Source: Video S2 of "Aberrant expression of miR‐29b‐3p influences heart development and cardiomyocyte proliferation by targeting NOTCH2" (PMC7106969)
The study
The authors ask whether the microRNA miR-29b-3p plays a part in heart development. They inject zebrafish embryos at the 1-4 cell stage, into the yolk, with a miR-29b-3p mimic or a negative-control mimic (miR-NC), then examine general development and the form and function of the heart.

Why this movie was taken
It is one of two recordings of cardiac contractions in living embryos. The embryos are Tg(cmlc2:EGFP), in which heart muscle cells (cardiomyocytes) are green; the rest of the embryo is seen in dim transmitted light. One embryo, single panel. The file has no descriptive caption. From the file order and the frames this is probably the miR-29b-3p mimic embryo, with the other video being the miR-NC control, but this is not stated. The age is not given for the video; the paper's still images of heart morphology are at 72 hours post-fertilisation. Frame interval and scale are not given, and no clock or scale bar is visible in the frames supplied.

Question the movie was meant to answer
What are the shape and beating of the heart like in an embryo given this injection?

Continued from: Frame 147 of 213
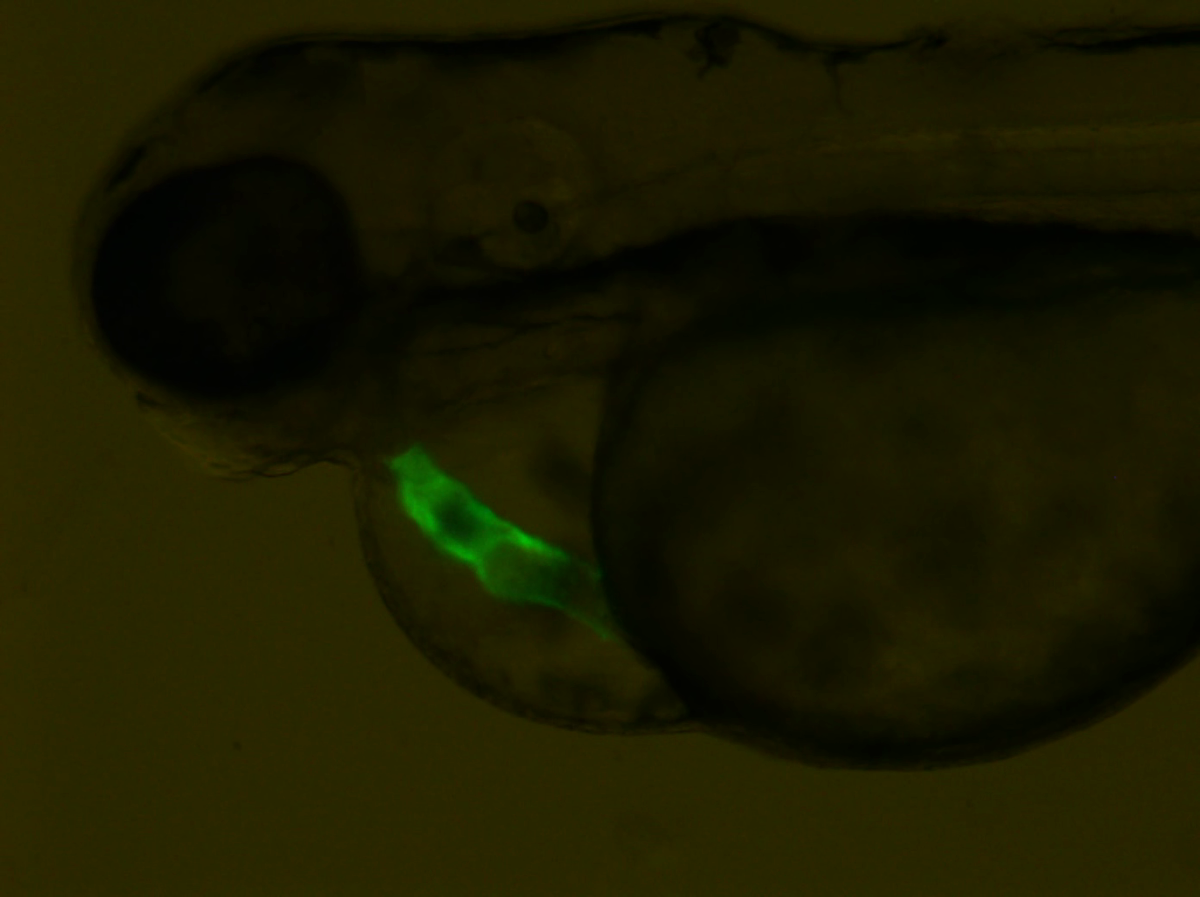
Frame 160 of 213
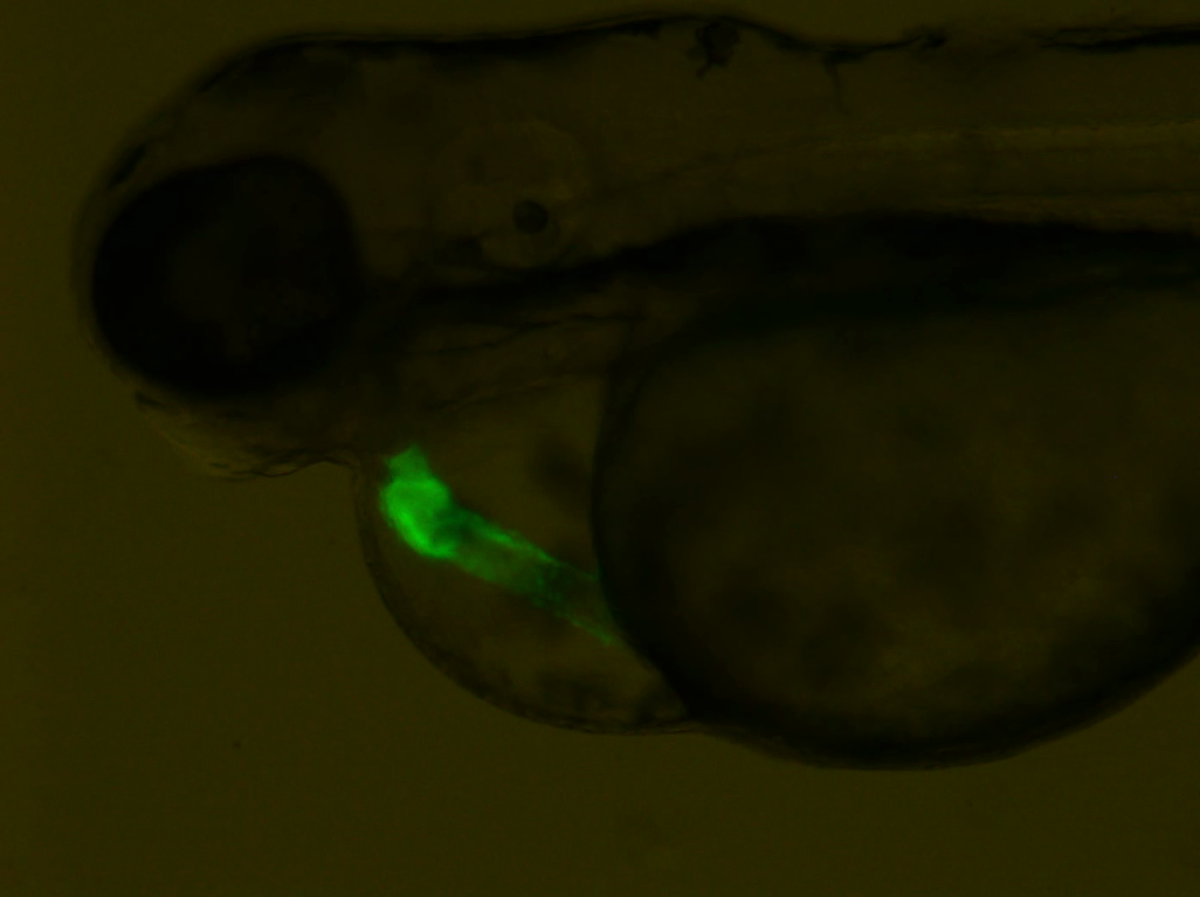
The ventricle has emptied for the seventh time and stays contracted, or slow to relax, while the atrium refills. By frame 148 its cmlc2:EGFP-marked walls have closed and the canal is pulled toward the outflow end, a collapse that falls between two successive images. At the same step the atrium lengthens and widens toward the yolk, where its wall turns speckled again, as expected of thin muscle stretched as it relaxes and fills, although focus may contribute.

The compact ventricle then lasts to the end of the interval, more than half of a 23-frame cycle. Through frame 160 it becomes slightly shorter and rounder and the upper atrial wall near the canal brightens, a late drift seen in earlier cycles, probably from continued muscle shortening and atrial filling.

As it contracts, the ventricle broadens beside the narrow outflow segment and swings at an angle to the atrium. This bend disappears at each filling, so it is probably contractile deformation of an unlooped tube rather than partial looping. The eighth opening is nearly due, but has not clearly begun.

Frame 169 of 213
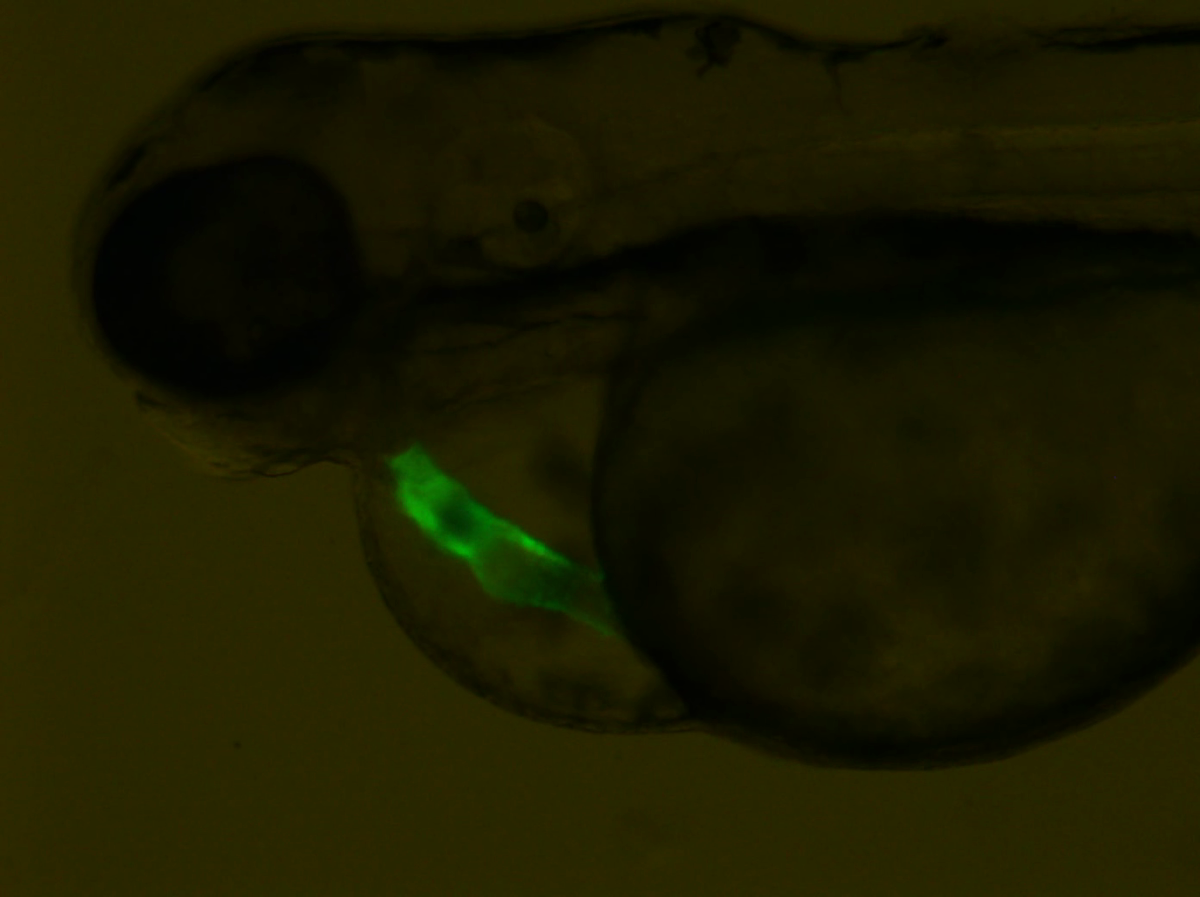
The heart has begun its eighth filling on schedule, and its ventricle relaxes in stages. At frames 161–164 the compact cmlc2:EGFP-marked ventricle has become slimmer and longer and the atrial wall less speckled, while the dark pocket stays at the inlet and the atrium is broad to the yolk. The first change is again probably ventricular cardiomyocytes letting go, as at frames 47–50 and 117–121.

By frame 165 the walls enclose a clear lumen, the canal has moved toward the yolk as a sharp waist, and the atrium bulges behind it with brighter walls. Its lower wall is drawn in a little near the yolk, consistent with an atrial push from the venous side, though shortening of the atrium as the canal shifts may contribute. Frames 165–169 repeat one image, so they show neither a pause nor further narrowing.

The ventricle's bend has straightened out again, supporting contractile deformation rather than looping. Eight near-regular openings still favour a steady pacemaker.

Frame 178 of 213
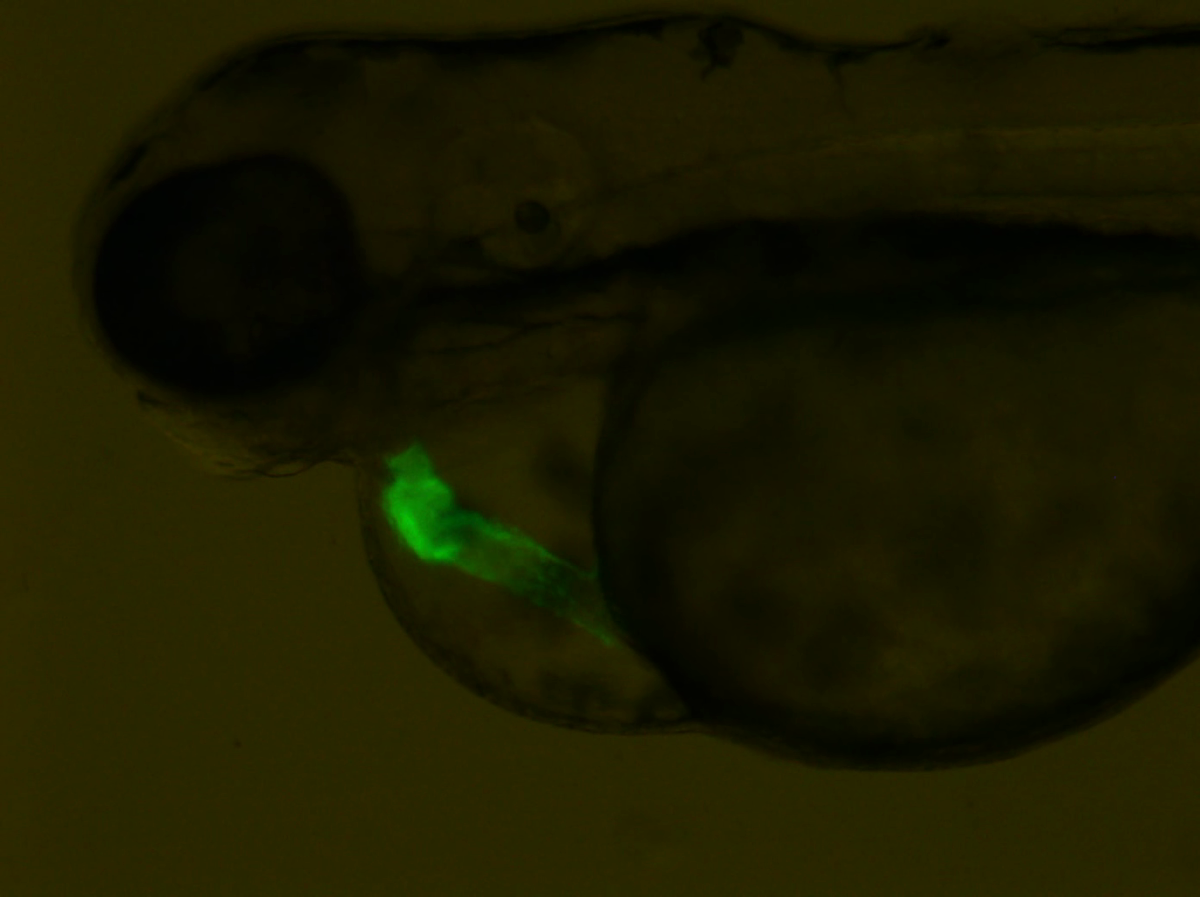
The ventricle has emptied for the eighth time, in two visible steps, and the atrium is refilling. At frames 170–173 the cmlc2:EGFP-marked ventricle has shortened and pulled the canal toward the outflow end, keeping a dark pocket on its inlet side. By frame 174 the walls have closed into a compact mass, which stays to frame 178 as its cardiomyocytes hold tension.

The third and sixth beats also emptied in steps, while the fourth, fifth and seventh looked abrupt. The ventricle probably passes through this intermediate shape on every beat, the lumen closing last near the canal, and coarse time sampling sometimes misses it; real beat-to-beat variation is not excluded.

The atrium loses its bulge, dims and lengthens with the first step, as in the sixth beat, and its yolk-end wall is already speckled then. Pull from the ventricle probably helps draw it out as it relaxes. The ventricle's bend returns with contraction, again without true looping.

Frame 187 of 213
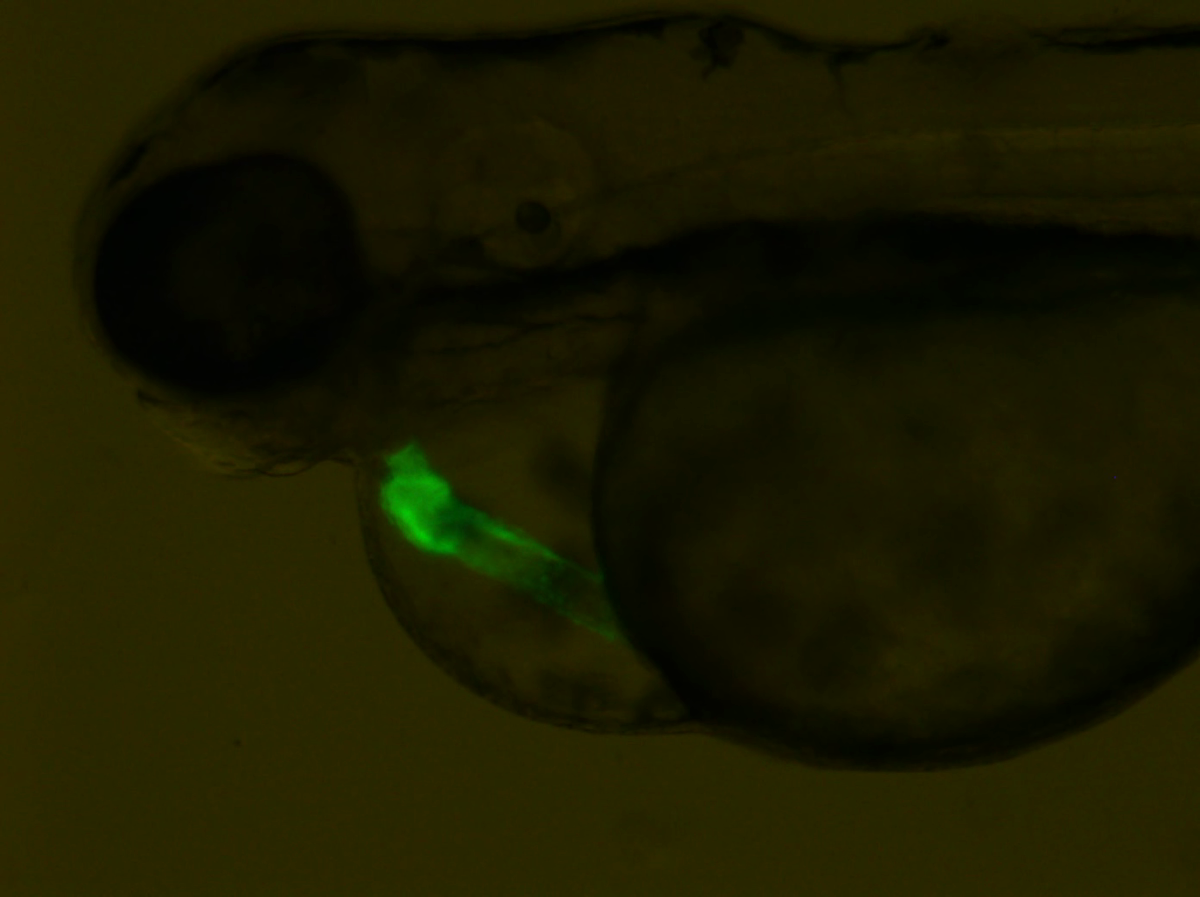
The ventricle stays contracted for the whole interval, and its ninth filling is due but has not yet begun. The cmlc2:EGFP-marked ventricle is slightly shorter and rounder at frames 179–182, so its cardiomyocytes have probably kept tension. At frames 183–187 it is marginally less dense and the yolk-end atrial wall is smoother and less speckled, an early change that also came just before relaxation in earlier beats, but the walls have not parted.

The last clear lumen appeared at frame 165, so with a cycle of about 23 frames the next should come near frame 188. The partial relaxation caught at frames 161–164 would recur near frame 184, and an image missing it by a few frames is within the sampling. Nothing therefore shows a missed beat or an irregular pacemaker. The atrium remains long and broad to the yolk, without contracting alone, so nothing suggests a blocked atrial beat.

The dark pocket at the inlet becomes more distinct and the upper atrial wall brightens, the late drift seen in earlier cycles, probably with continued atrial filling.

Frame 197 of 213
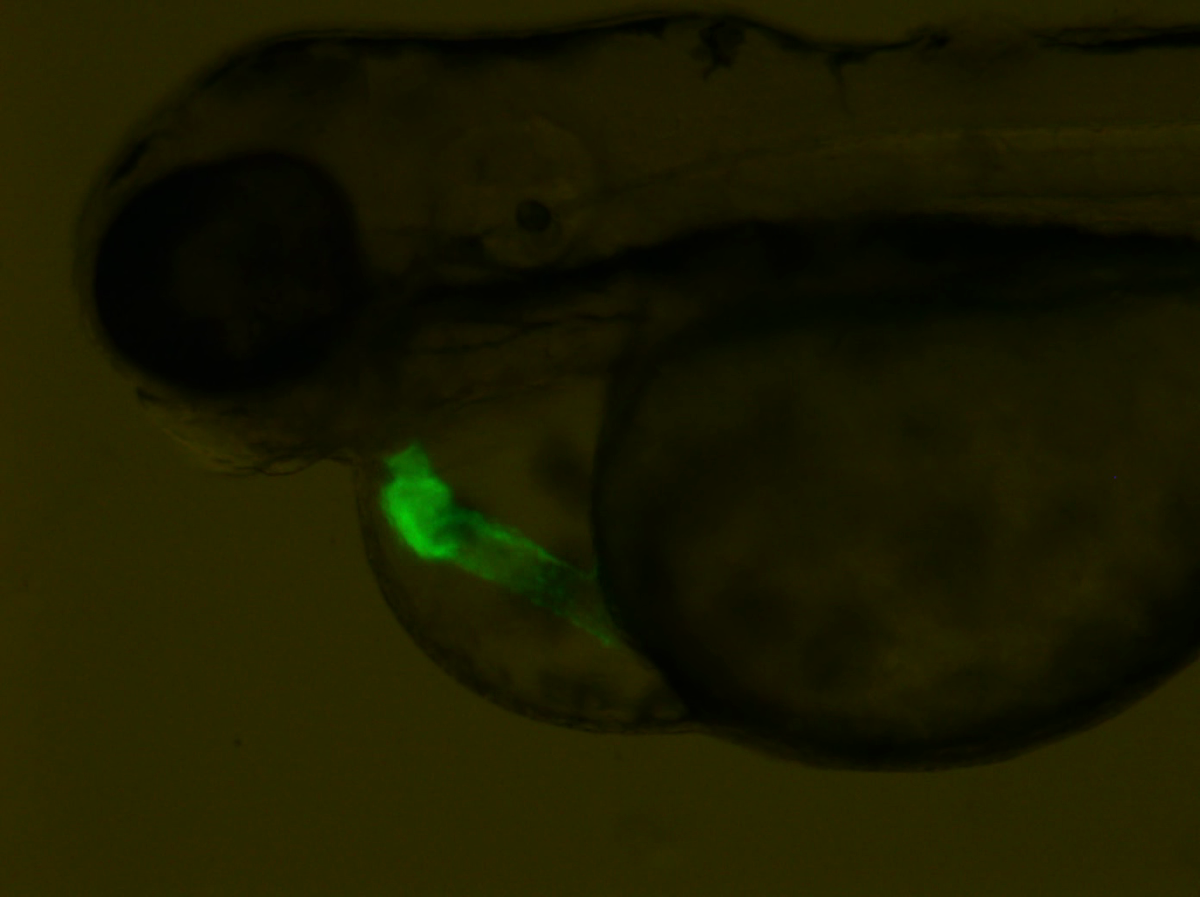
The ninth beat arrives on schedule: the ventricle fills, begins to shorten and then empties. By frame 188 its cmlc2:EGFP-marked walls enclose a lumen and the canal has moved toward the yolk, 23 frames after the eighth beat's lumen was clear. No beat was dropped.

The atrium is already bright, bulges behind the canal and tapers toward the yolk at frame 188, so relaxation and atrial push cannot be separated this time. By frame 192 the lumen is rounder, the ventricle broader and the waist sharper, and the canal has moved back toward the outflow end while the atrium's yolk end is still narrow. The ventricle has therefore probably started contracting before the atrium reopens, the same order seen at frames 99–103, and this fits atrial excitation leading the ventricle.

By frame 197 the ventricle is compact and bent, and the longer atrium is speckled and wider toward the yolk. This matches the expected cycle, so the pacemaker still looks steady.

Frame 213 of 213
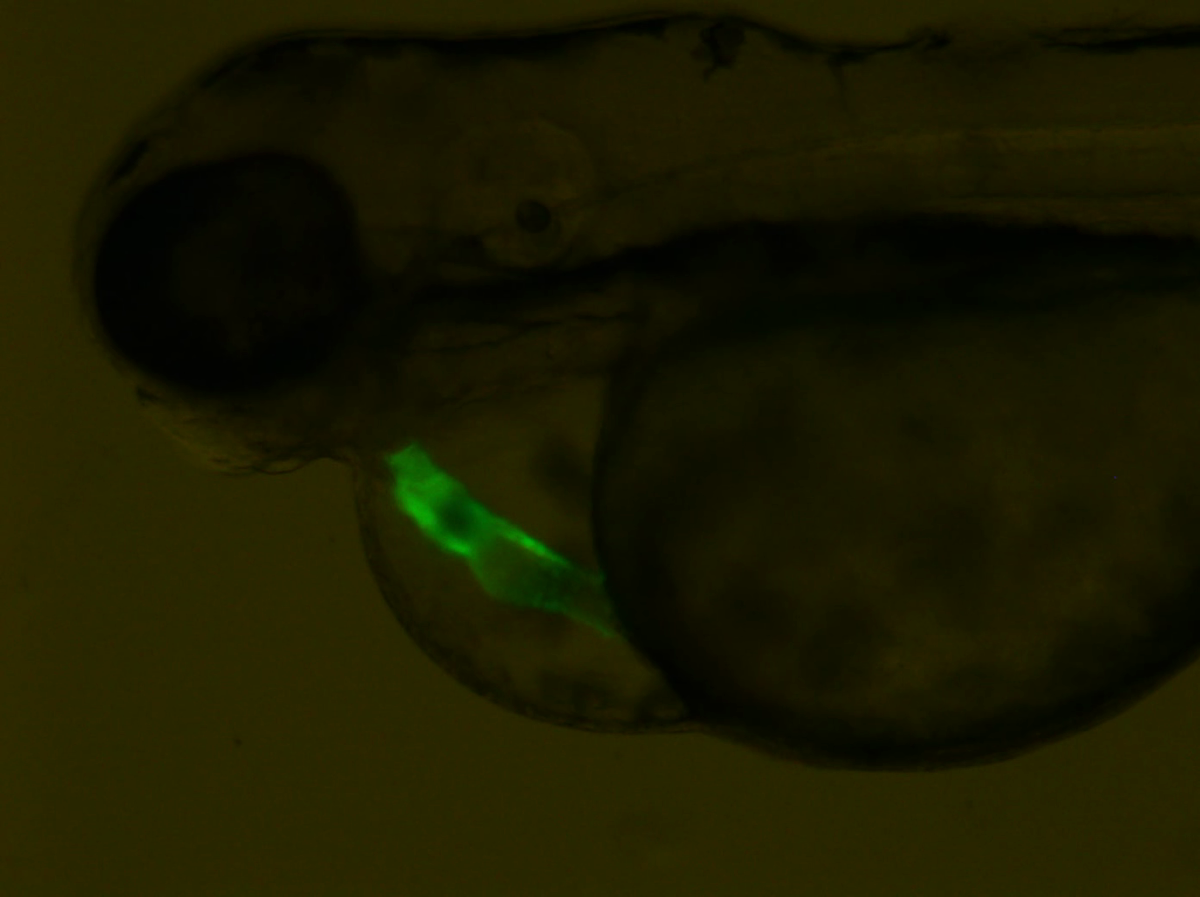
The heart has begun its tenth filling on schedule, and the ventricle again relaxes before it fills. It stays compact through frame 204. At frames 205–209 the cmlc2:EGFP-marked ventricle has become slimmer and longer and the atrial wall has lost its speckle, while the atrium stays long and broad to the yolk. By frame 210 the ventricular walls enclose a lumen and the front of the atrium bulges behind the displaced canal. The atrium's yolk end is still fairly broad, so its contraction has probably only begun. Frames 210–213 repeat that image, and the movie stops before this beat empties.

The lumen opens 22 frames after the last. The ten fillings fit one steady cycle of about 23 frames, any wander being smaller than the gap between images. Pacing and chamber order therefore seem largely preserved, while the heart remains unlooped within an oedematous pericardium. The paper's other recording, presumably the control, shows a looped heart with little space around it. That suggests shape is more disturbed than rhythm in this embryo, but without a frame interval, visible flow or more embryos, rate, output and the role of miR-29b-3p remain unproven here.

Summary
The heart of this embryo beats as a two-chambered pump, but is stretched almost straight across a swollen pericardium. cmlc2:EGFP marks a compact ventricle under the head and a dimmer presumed atrium reaching the yolk. A ventricular lumen opens ten times, first seen at frames 5, 29, 51, 73, 95, 122, 139, 165, 188 and 210. The image is renewed only about every 4.4 frames, so each beat is caught about five times; all ten fit one steady cycle of about 23 frames, with no beat dropped or clearly late. In several beats the ventricle first loosens while the atrium stays broad (frames 47–50, 117–121, 161–164, 205–209). The lumen then opens as the atrium brightens and bulges behind the canal, and the atrial yolk end narrows, probably through atrial contraction. The ventricle next closes, pulling the canal toward the outflow end (for example, frames 82, 104, 148 and 197), while the atrium lengthens and presumably refills. One emptying per filling in nine completed beats suggests steady pacing and conduction across the canal. The oedema and unlooped form do not visibly change.

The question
The movie answers the question partly. Shape is clear: the chambers lie nearly in line, without normal looping, in an oedematous pericardium, whether the ventricle is filled (frames 55, 213) or contracted (frames 1, 108, 160). In the paper's other recording, presumably the control, the heart is looped and nearly fills its pericardium. Beating is also clear in outline: both chambers change shape, in a regular rhythm and in the normal order. Atrial movement of its own is best seen from frames 95–98 to 99–103, when the yolk end narrows although the canal lies in the same place, and at frames 192–196, when the ventricle shortens while the atrium is still narrow. Heart rate cannot be given without a frame interval, and output cannot be judged without visible flow. With one embryo of unconfirmed treatment, and one presumed control, the movie cannot attribute the defect to miR-29b-3p, nor say whether oedema or failed looping came first.

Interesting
The ventricle stays small for about 60–70% of the cycle and loosens before the atrial push. This could mean sustained contraction or slow relaxation. It may be normal: the looped heart in the other recording is also small for about 60% of its cycle. Whether the small remaining difference is real needs fast imaging with a calcium reporter, at controlled temperature, in several embryos of each group.

A dark pocket remains at the ventricular inlet during contraction (frames 108, 160). It could be residual lumen, a bent inlet or blood leaking back through a poorly formed canal. The pocket recurs reliably, but leakage is a guess. Labelled red cells would show flow direction, and an endocardial reporter the canal cushions.

The atrial wall is speckled while the ventricle is contracted (frames 108, 160) and smoothest just before filling (frames 117–121, 205–209), when the atrium is still long. Stretch of thin or gappy muscle is therefore not a full explanation; filling or a shift in focus may matter as much, and confidence is low. Confocal imaging with membrane and nuclear labels, plus cardiomyocyte counts against miR-NC embryos, would test it.

